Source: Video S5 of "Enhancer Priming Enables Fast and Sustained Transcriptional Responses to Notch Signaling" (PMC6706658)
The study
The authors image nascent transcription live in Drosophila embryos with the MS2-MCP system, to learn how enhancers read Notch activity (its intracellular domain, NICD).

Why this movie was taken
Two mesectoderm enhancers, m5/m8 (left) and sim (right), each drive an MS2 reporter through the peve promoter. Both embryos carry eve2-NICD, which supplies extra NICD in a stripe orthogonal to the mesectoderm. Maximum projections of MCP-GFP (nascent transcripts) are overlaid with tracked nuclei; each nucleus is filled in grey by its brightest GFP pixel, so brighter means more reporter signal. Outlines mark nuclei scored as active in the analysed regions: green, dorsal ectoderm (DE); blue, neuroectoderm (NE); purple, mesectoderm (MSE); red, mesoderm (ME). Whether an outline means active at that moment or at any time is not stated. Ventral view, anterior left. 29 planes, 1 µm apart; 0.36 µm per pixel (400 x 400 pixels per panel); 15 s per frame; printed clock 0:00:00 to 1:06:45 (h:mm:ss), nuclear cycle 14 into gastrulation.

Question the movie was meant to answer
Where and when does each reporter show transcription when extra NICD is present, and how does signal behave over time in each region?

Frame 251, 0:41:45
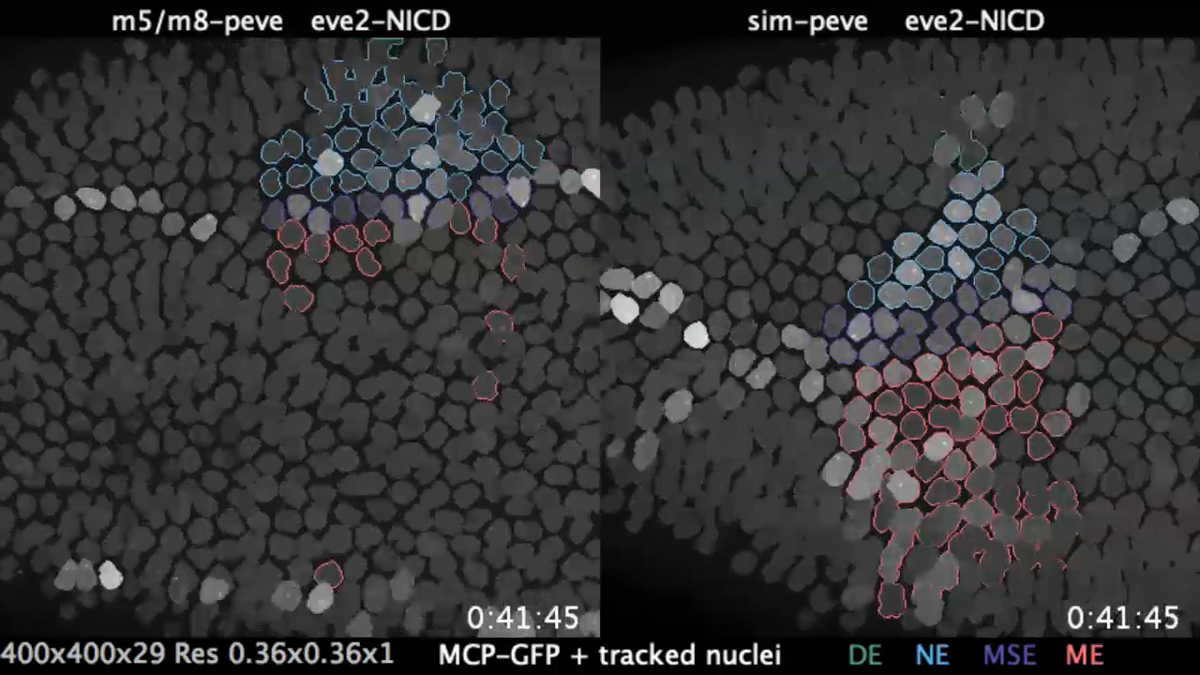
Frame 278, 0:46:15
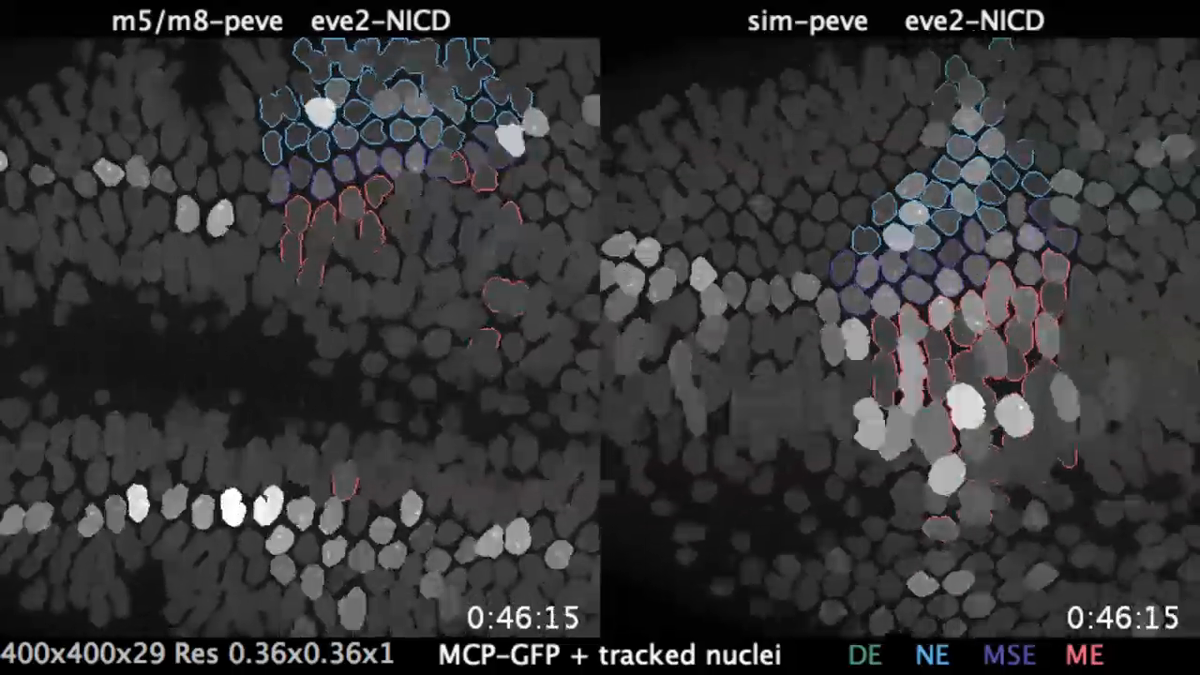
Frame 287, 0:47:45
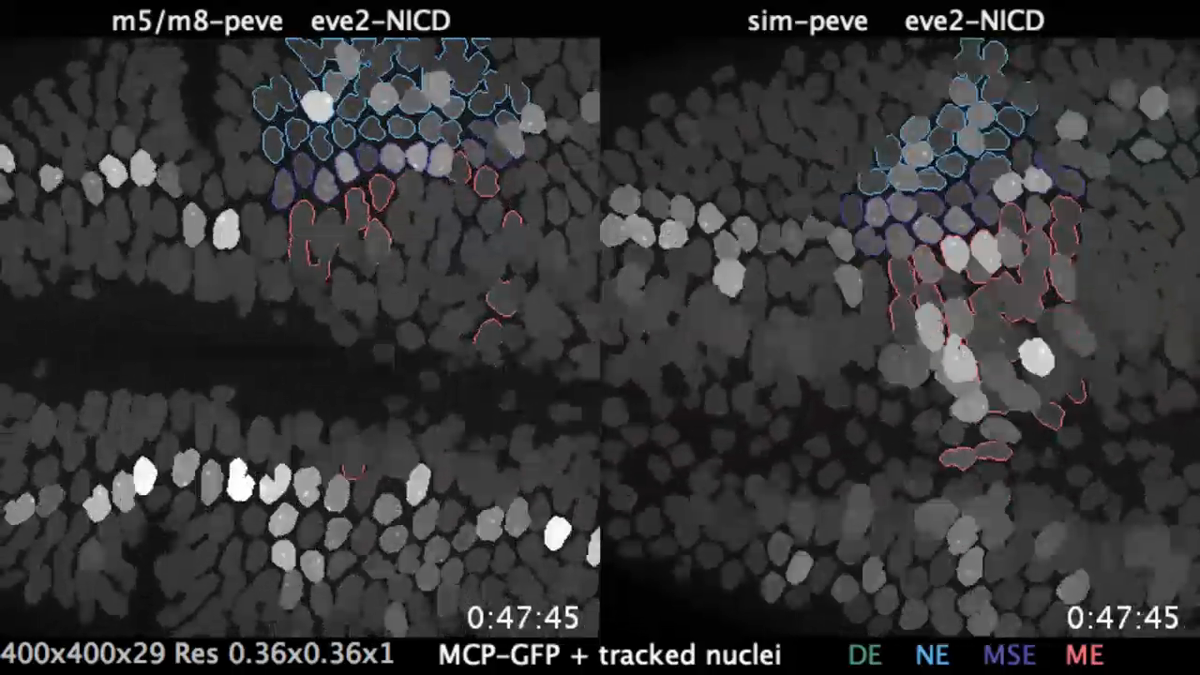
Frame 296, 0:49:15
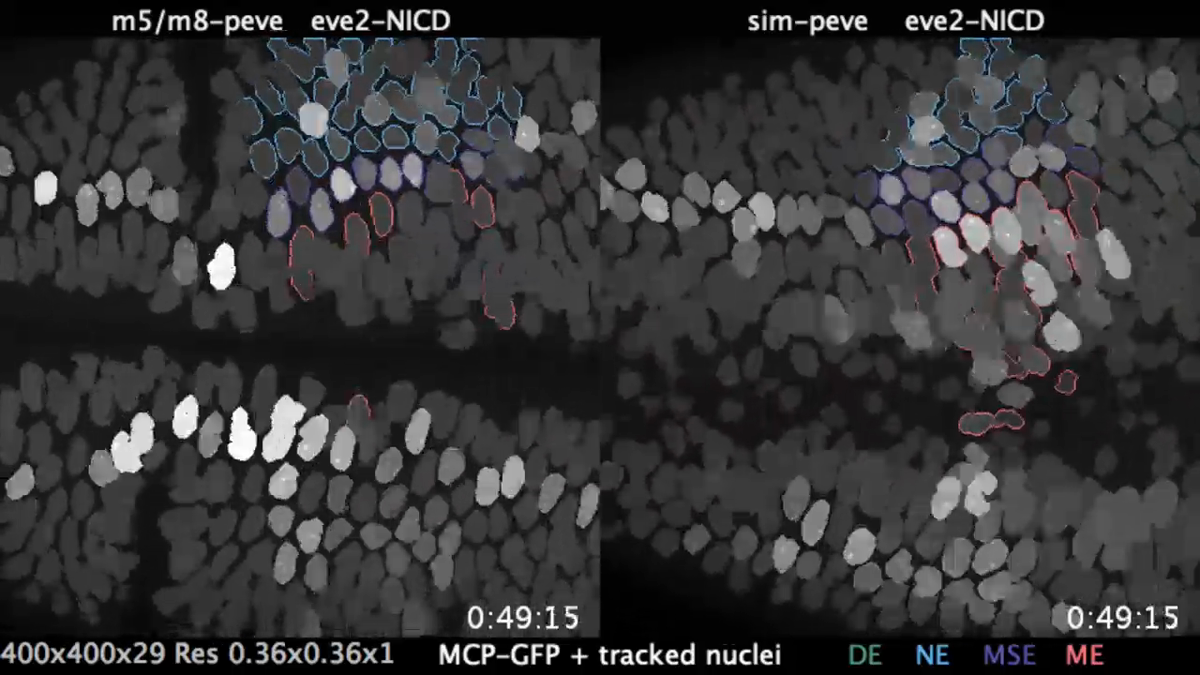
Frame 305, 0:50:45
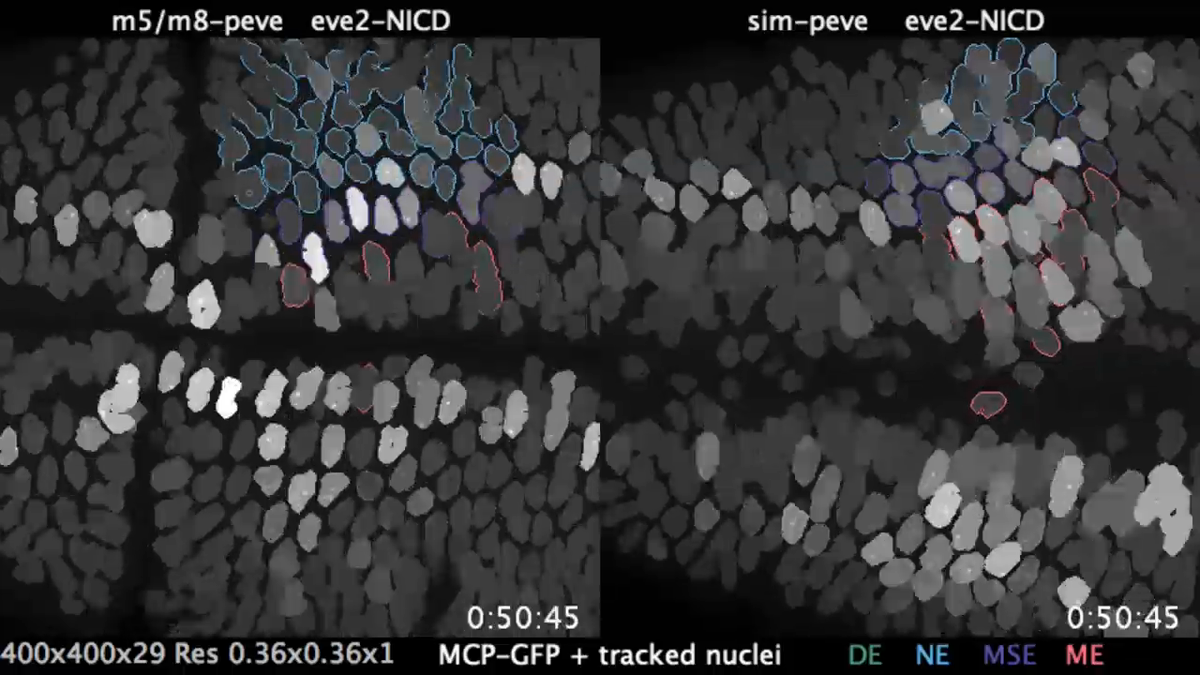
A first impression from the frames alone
Sim surges in midline mesoderm as those cells invaginate, while its ectodermal response weakens. Seen: at 41:45 to 43:45 the strongest mesodermal nuclei are a deep group near the midline and an anterior column, with several dim rows between the deep group and the mesectoderm. They brighten through 45:45 to 46:15 as the furrow opens, while sim neuroectoderm and mesectoderm look patchier. Established: midline cells normally constrict first, and mesectodermal output of these enhancers is reported to rise with tissue movements. Inference: mesodermal sim may also be boosted by the mechanical or cell-state change, or Snail repression may weaken first there. Nuclei moving deeper should usually look dimmer, so depth alone is a poor explanation, but overlap and merging are serious concerns.

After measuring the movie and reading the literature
Apparent midline gene surge is ordinary bursting
In the one fly embryo shown with this reporter and extra Notch signal, a few future muscle-layer cells flare as the tissue starts to fold, but as many followed cells dim as brighten, and the midline cells do not lead, so this looks like the bursting the authors already reported.

The tests this claim most needs, a second embryo, 3D spot counts, apical area, Snail level and blocked invagination, cannot be run on these projections. The tests that can be run mostly go against it.

The fill in the movie is the brightest pixel per nucleus, unreliable once nuclei overlap. Video S4 is the unfilled projection of the same embryo, so I measured the spots themselves. Summed spots in the striped mesoderm rise about 2.4-fold from 40.5 to 44.5 minutes, but cells are crowding together and the far side is coming into view. Following 46 outlined mesoderm nuclei, 23 rise and 23 fall, mean +2.3 (-0.5 to 5.3), and the same comparison begun up to four minutes earlier gives +2.0 to +2.6. There is no net surge special to furrowing.

Nor do midline cells lead. Of the 13 tracked nuclei nearest the midline, 4 rise; change is unrelated to distance from the mesectoderm. These nuclei lie on the dim, curved edge, so this is weak evidence. Rows 3-4 stand out, 11 of 14 rising, but a row group this high appears in 15% of label shuffles. The anterior side is higher on average (one-sided p 0.046, uncorrected), yet only 6 of its 10 nuclei rise. Five nuclei carry two thirds of the gain in rows 1-7. The flares are real light: background and histone signals fall and unstriped mesoderm stays dark. Late fill in deeper rows climbs without matching spots.

Mesectoderm does fall (9 of 13 nuclei), but it was already falling before, matching the published trough. Neuroectoderm barely changes in the test windows (16 of 26 down, interval spans zero) and drops clearly only after about 45 minutes.

As controls, m5/m8 with the same NICD stripe has no mesodermal spots at any of 12 times, and wild-type sim shows no visible surge. These show the mesodermal signal depends on enhancer and NICD, not that it surges.

The source paper reports sim as bursty in this mesoderm and plots its mean as flat to about 44 minutes, then falling. The same group later reported a gastrulation-linked boost in mesectoderm and neuroectoderm (PMC9183233). Its extension to mesoderm is possible but not shown here.

Committed reading: about 75% ordinary bursting plus display effects. What is left as new is a nominal row and anterior bias in one embryo. The authors' eight sim eve2-NICD embryos, traced in 3D and sorted by row, would settle it.

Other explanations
1. The known gastrulation boost reaching mesoderm (about 12%). For: PMC9183233 reports it for m5/m8 and sim in MSE, and for m5/m8 with ectopic NICD; rows 3-4 jump between 40.8 and 42.2 min. Against: no net rise peculiar to this time; population ME mean falls from about 44 min; the jump precedes the MSE's ventral shift (about frames 264-268). Needed test: blocked invagination plus 3D traces aligned to apical constriction; cannot be run here.
2. Mostly optics or segmentation (about 10%). For: merged fills, curved edge, lost tracks. Against: raw spots in rows 3-4 rise while background and histone fall. It does explain part of the late deep brightness.
3. Snail repression weakening first at the midline (about 3%). For: sim carries a Snail motif and Snail represses sim in mesoderm. Against: 4 of 13 midline-most nuclei rise, though poorly visible. Needed test: Snail level per row; not imaged.

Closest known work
Nearest result: PMC6706658 (source, opened): bursty sim in NICD-exposed mesoderm, ME mean over time. Same phenomenon; only the row breakdown differs.
PMC9183233 (opened by keyword): m5/m8 and sim nearly double in MSE at mesoderm invagination, alpha-Catenin dependent; m5/m8 with eve2-NICD shows trough then second peak in MSE and NE. Same: timing near gastrulation and the trough. Differs: mesectoderm and neuroectoderm, not mesoderm.
PMC12898112 (opened by keyword): light-activated NICD turns on sim RNA in mesoderm without removing Snail; the passages I read give no furrow timing.
PMC11545809 (opened by keyword): Su(H) and sog enhancer bursting; different enhancer.
Left as new: only a nominal, uncorrected row 3-4 and anterior bias in one embryo.

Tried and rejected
My first reading treated the row 3-4 bootstrap interval as a real row effect; shuffling labels (p 0.155) and repeating the test at earlier times removed that. Midline gradient: not found. Saturation, background and histone brightening: not the cause. Spatial sums: only an upper estimate. First tracking run returned nothing; replaced by optical flow with overlays. Cannot be run: 3D spot counts, apical area, Snail level, blocked invagination, a second sim eve2-NICD embryo.

